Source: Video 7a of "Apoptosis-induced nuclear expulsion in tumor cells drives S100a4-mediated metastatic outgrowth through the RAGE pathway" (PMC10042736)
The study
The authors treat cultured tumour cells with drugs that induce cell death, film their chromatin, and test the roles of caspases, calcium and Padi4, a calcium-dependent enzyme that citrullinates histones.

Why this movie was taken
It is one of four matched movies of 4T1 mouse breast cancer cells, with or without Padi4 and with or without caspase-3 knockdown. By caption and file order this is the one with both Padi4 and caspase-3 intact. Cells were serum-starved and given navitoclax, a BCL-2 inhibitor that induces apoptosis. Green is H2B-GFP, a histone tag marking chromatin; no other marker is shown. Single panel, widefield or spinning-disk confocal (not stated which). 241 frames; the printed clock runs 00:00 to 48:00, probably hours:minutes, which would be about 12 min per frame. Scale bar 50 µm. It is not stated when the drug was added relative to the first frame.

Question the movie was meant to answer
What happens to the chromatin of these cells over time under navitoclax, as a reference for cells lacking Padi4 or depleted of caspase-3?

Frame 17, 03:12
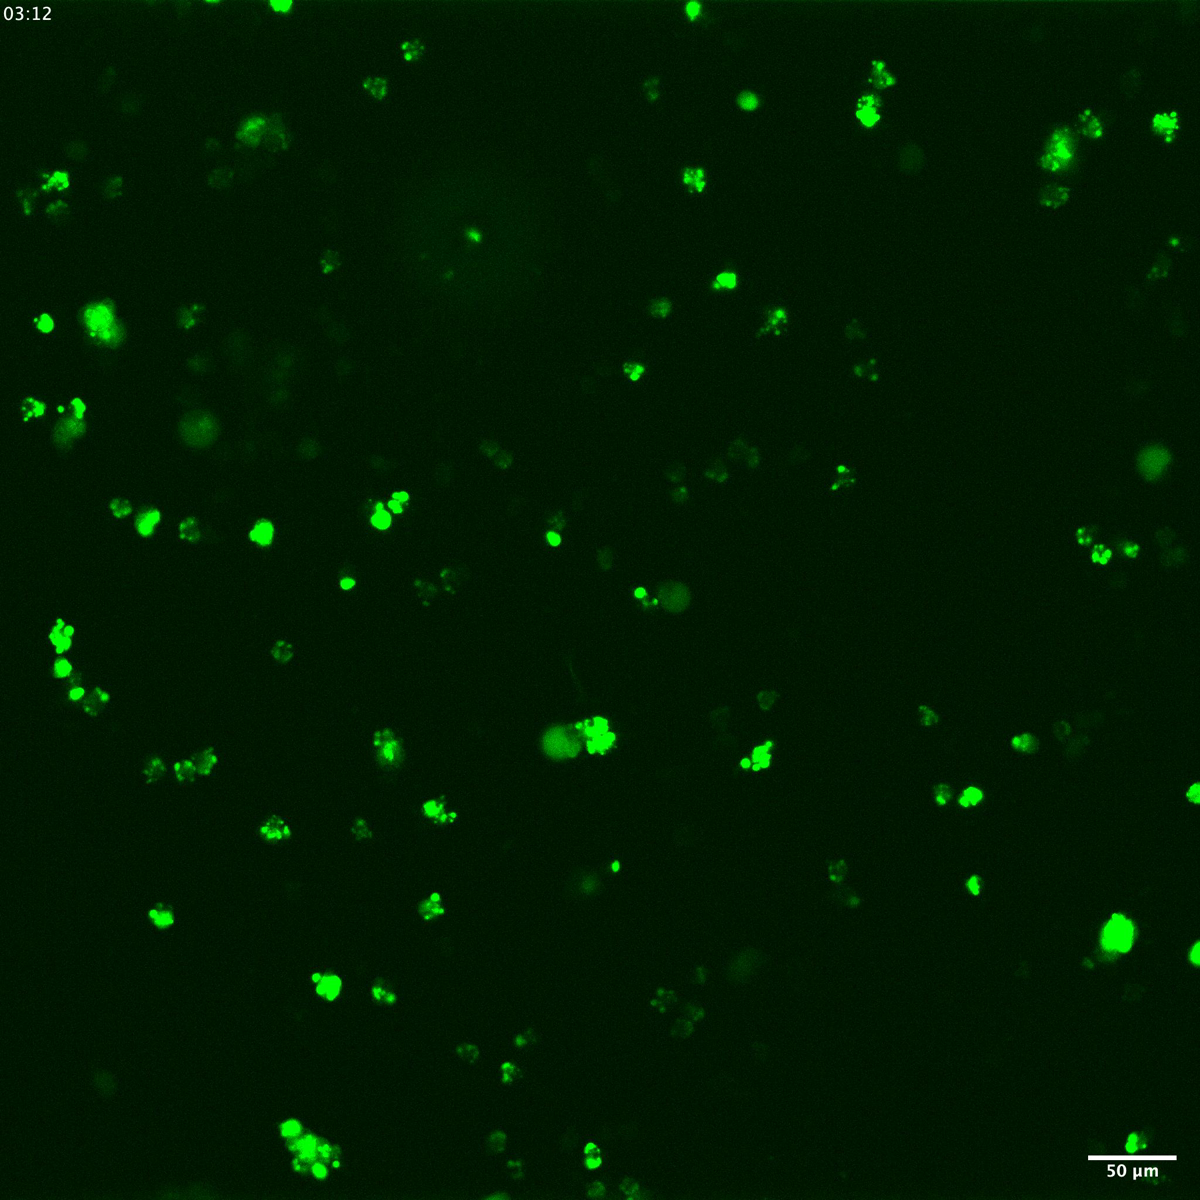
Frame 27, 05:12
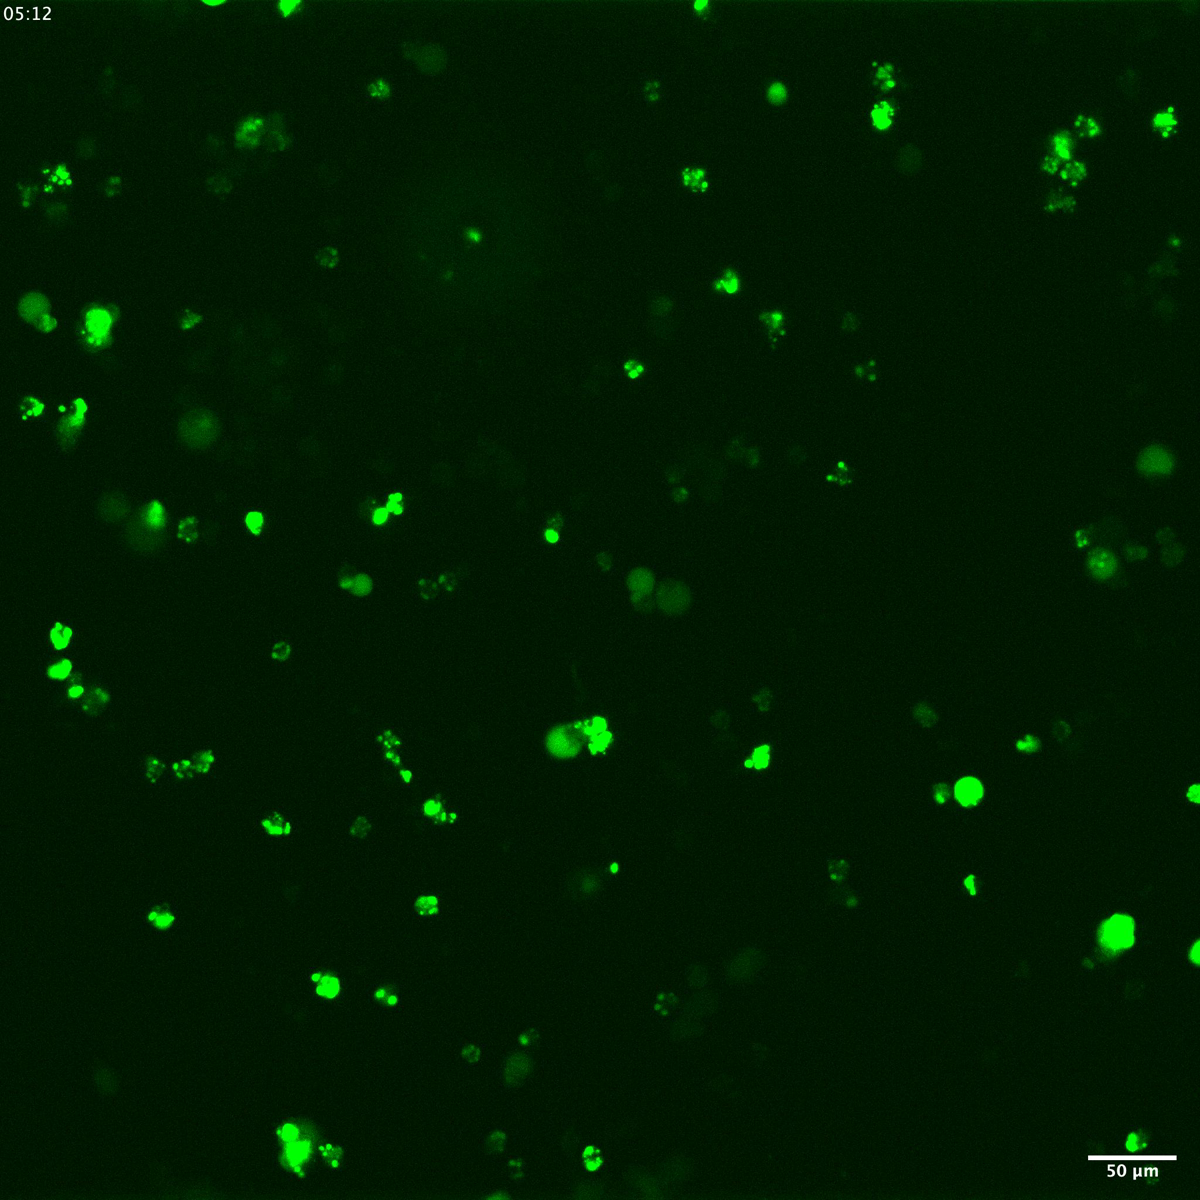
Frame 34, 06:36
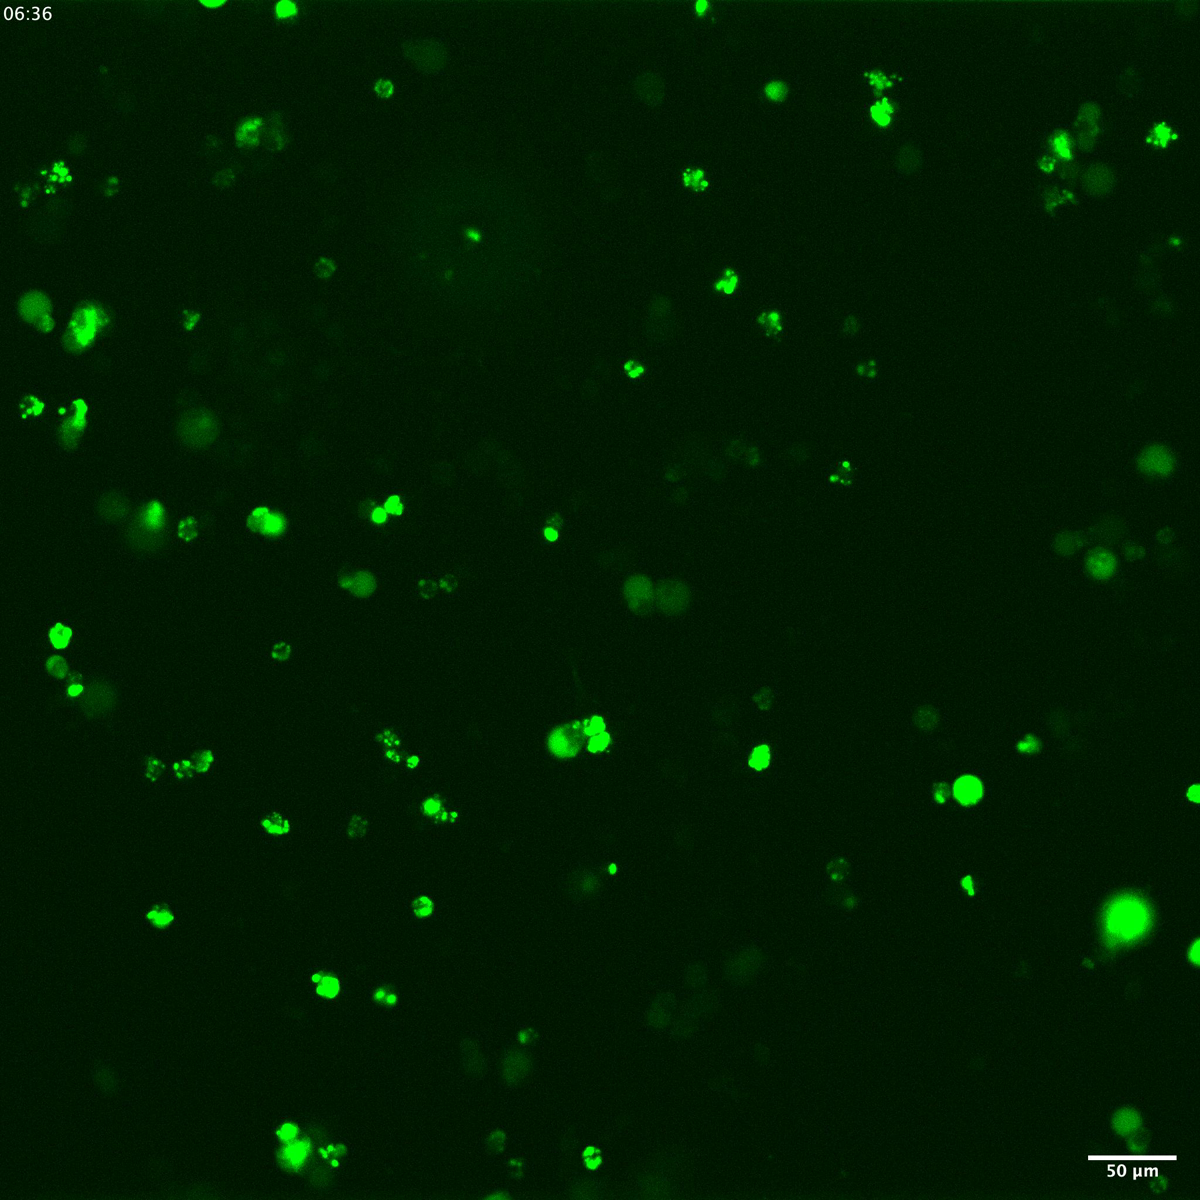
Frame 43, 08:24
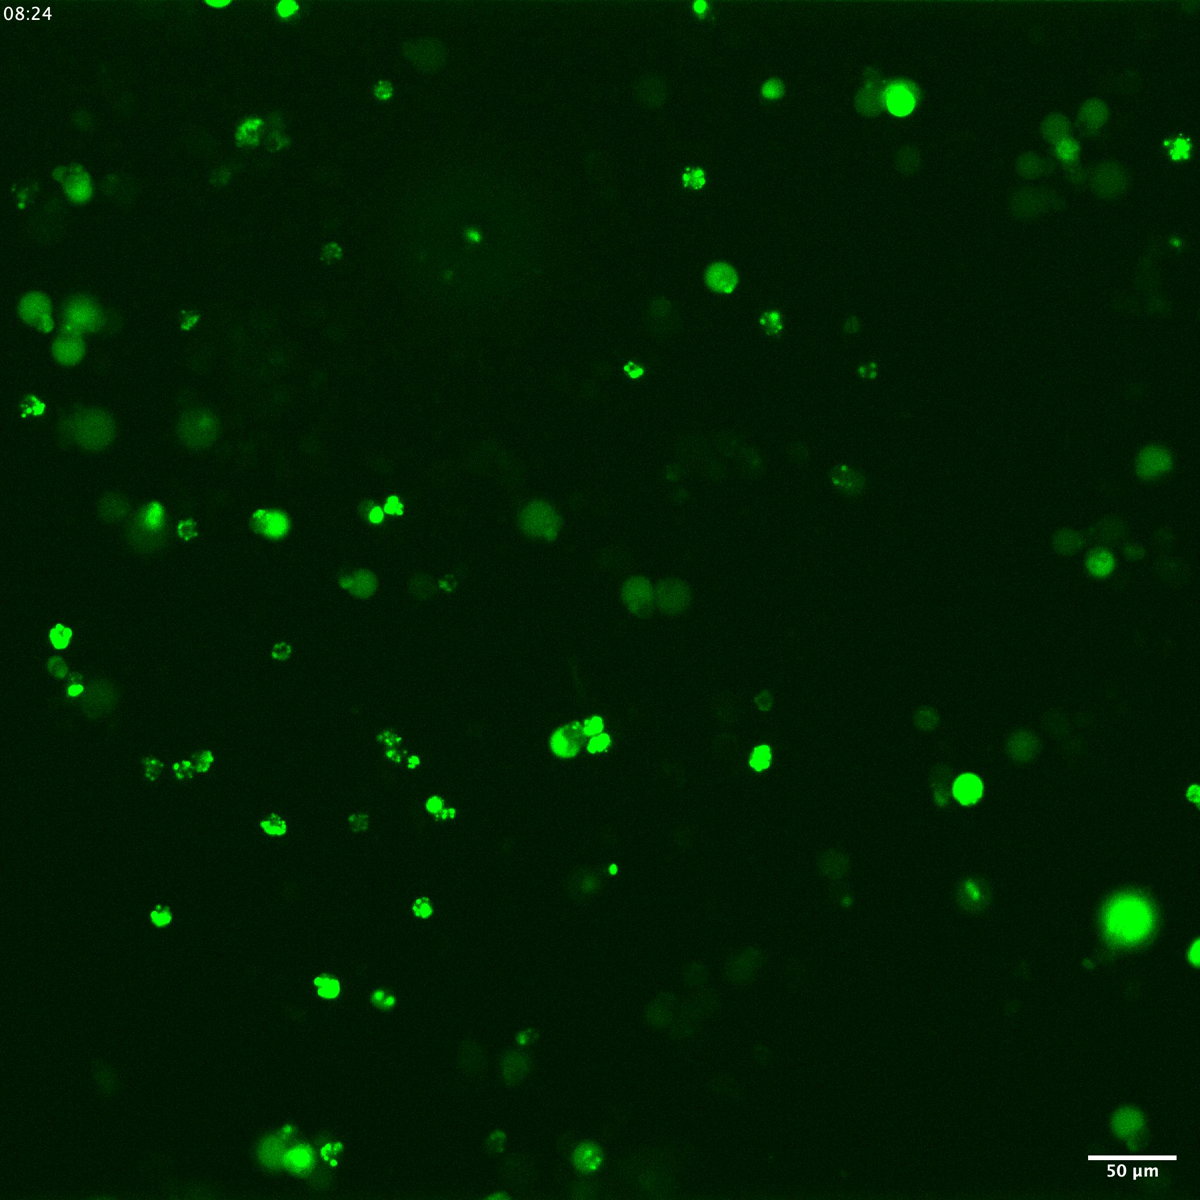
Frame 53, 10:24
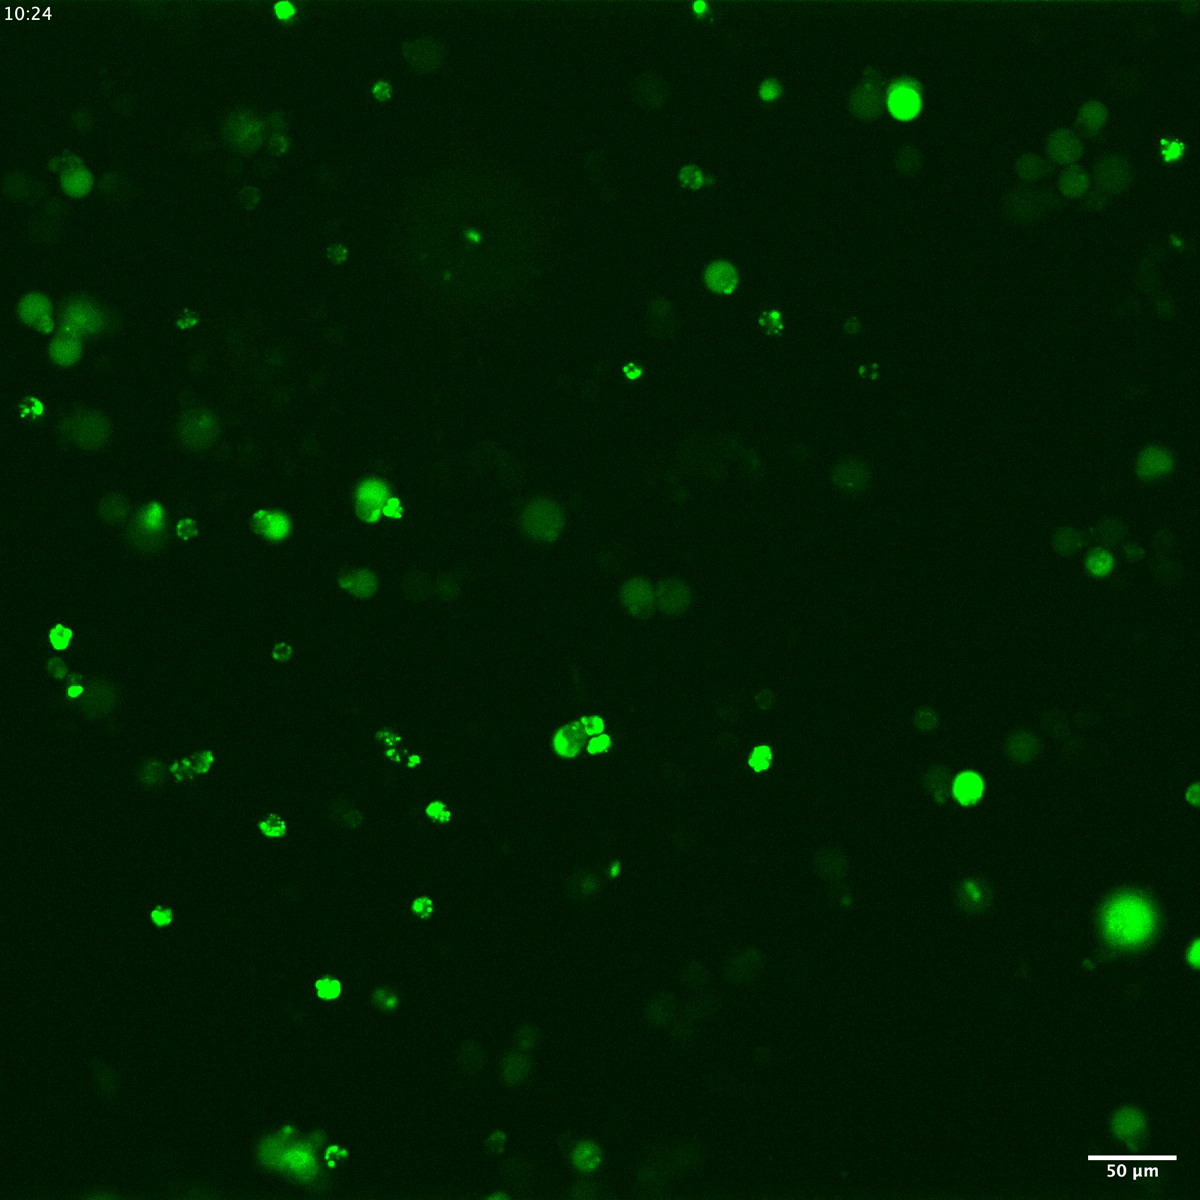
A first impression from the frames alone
Cells in a cluster seem to open their chromatin in local bouts. Seen: the upper-right cluster is beaded at 06:48 and is a bunch of smooth H2B balls by about 09:36-10:24. The left-edge group, including a lumpy mass and a neighbouring cell with a dense piece, changes from dense to smooth between 06:48 and 08:12. Several isolated cells keep their beads for many more hours. The notes stress that each cell converts independently, and they do not test for spatial clustering. Known: related cells can share apoptosis timing, and some forms of death spread between neighbours. Inference: lysis or chromatin opening may be locally correlated through kinship, a shared environment, or a released factor such as ATP, histone or calcium. Counter-evidence: one touching pair opened about eleven hours apart, and conversions are common in this period anyway.

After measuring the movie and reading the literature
Clustered cells' shared bursting time not proven
One clump of six dying mouse breast cancer cells did open its chromatin within about three hours, but across 96 scored cells neighbours were at most slightly better matched in time than chance, and the match depended on how it was tested.

What is missing comes first. No lineage, flow or blocking experiment exists, scoring was not blinded to position, and the other movies have too few close pairs. The cause cannot be tested here, and replication failed for lack of data.

When these 4T1 cells die under navitoclax, the nucleus condenses, breaks into beads, and later often becomes a larger smooth H2B ball, which the paper calls nuclear expulsion. In this movie 77 of 96 scored cells did so, 10 dimmed without a ball and 9 never opened.

The cited cluster is genuine. Six of six cells at upper right opened one by one between frames 31 and 45, 2.8 hours in all, while neighbours stayed sharp. A seventh cell, about 27 um away, waited until about frame 97. The left-edge group is less convincing: 5 of 9 cells opened in frames 36-40, spread over up to 137 um, and the other 4 opened at frames 21, 28, 47 and about 75. Frame 1 copies frame 241 and was excluded.

The background matters: 42% of the 77 openings fall in frames 35-53. Pairs of opened cells within 25 um were closer in time than shuffled pairs (22 pairs, P=0.036), but not once the groups that prompted the idea were removed (15 pairs, P=0.13). Linked groups showed no effect (P=0.25; correlation -0.04), with 94% power for a correlation of 0.6 but only 25% for 0.2.

Several results go the other way. With all 96 cells, pairs within 40 um gave P=0.009, and P=0.025 without the nominated groups. Nearest neighbours among opened cells gave P=0.037 without those groups. Pairs 40-80 um apart gave P=0.027, and 0.044 after allowing for crowding. Crowding raised the 40 um result to P=0.086. Pairs closer than 20 um gave P=0.31, so what signal there is looks regional and not contact-driven. None of these P values is corrected for the number of tests.

In the replicate movie 8a an automatic detector gave striking clustering, but it counted drifting balls repeatedly; 17 verified openings left two close pairs and no effect. 7c kept a nominal P=0.048 on two pairs, and 8b had one pair.

I commit to mostly independent opening in a shared time window, with at most weak regional similarity (about 65%). Sister cells sharing death times is published, and spreading waves are known for ferroptosis. The source figures for this experiment show averages and traces without positions. Lineage tracking and larger fields would settle it.

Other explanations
1. Shared surroundings or clump density, about 15%. For: earlier timing where density is high (rho -0.30, P=0.003, 96 cells) and similarity extending to 40-80 um. Against: among the 77 opened cells rho is -0.17, P=0.13; P=0.044 at 40-80 um survives density strata.
2. Kinship, about 15%. For: sister cells share time-to-death in another system (PMC6303304). Against: lineage is not visible here; one close group differs widely (cells 17/53 opened at frames 20/21, cell 90 dimmed at about 80).
3. Contact relay or released factor, about 4%. For: one-by-one opening in the six-cell clump. Against: a seventh cell about 27 um away lagged the last of them by about 10 h; pairs <20 um showed P=0.31 with all cells (P=0.09 on 8 pairs with opened cells only); no perturbation exists.
4. H2B-GFP level, about 1%: rho 0.11, P=0.30, and stratifying does not alter the result.
5. Focus, drift or splice for the cluster: excluded within frames 28-48.

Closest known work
PMC6303304 (opened) is nearest: time-to-death of sister leukaemia cells on vincristine is strongly correlated. Same: drug-death timing shared by relatives. Differs: death onset, known lineage, another drug and cell type.
PMC11639682 (opened): ferroptosis spreads as ROS waves at about 5.5 um/min; it says diffusive bystander effects reach about 20 um or 2-3 cells, and apoptotic death has less spatial order than ferroptosis. Differs: another mechanism, and no front was tested or seen here.
Listed only, not opened: PMC13503882, PMC13440254 (ferroptosis spread); PMC9754625, PMC10657445 (NINJ1 and rupture after apoptosis or in secondary necrosis).
Left as new, if real: weak neighbour matching of the late chromatin opening; not found in 6 searches, and not established here.

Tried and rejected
- An automatic ball detector gave apparent <25 um clustering in 8a (P<0.001), 7c (P=0.005) and 8b (P=0.03), with main at P=0.086. Rejected: in 8a, inspected by eye, floating balls were counted repeatedly along their paths and shuffling cells were counted as openings. On the main movie it matched only 47 of 77 hand times within 5 frames.
- Requiring a stationary ball cut events to 51 of 104 (main), 25 of 114 (8a), 25 of 136 (8b) and 12 of 43 (7c). 8a then gave P=0.40 (2 pairs), and its 17 hand-verified openings P=0.41 (2 pairs). 7c still gave nominal P=0.048 on 2 pairs, which counts against my reading but is too few to use. If real, it would be in cells lacking Padi4.
- Post hoc odds: six random opened cells within 14 frames, P=0.025 (0.006 drawing from all 96); five within 4 frames, P=0.0005. Both sets were chosen for being tight. With local members restored: P=0.69 (0.33 from all 96) for upper right, 0.55 (0.17) for the left strip.
- Limits: one scorer not blinded to position, 2D distances, mobile and out-of-focus cells excluded.

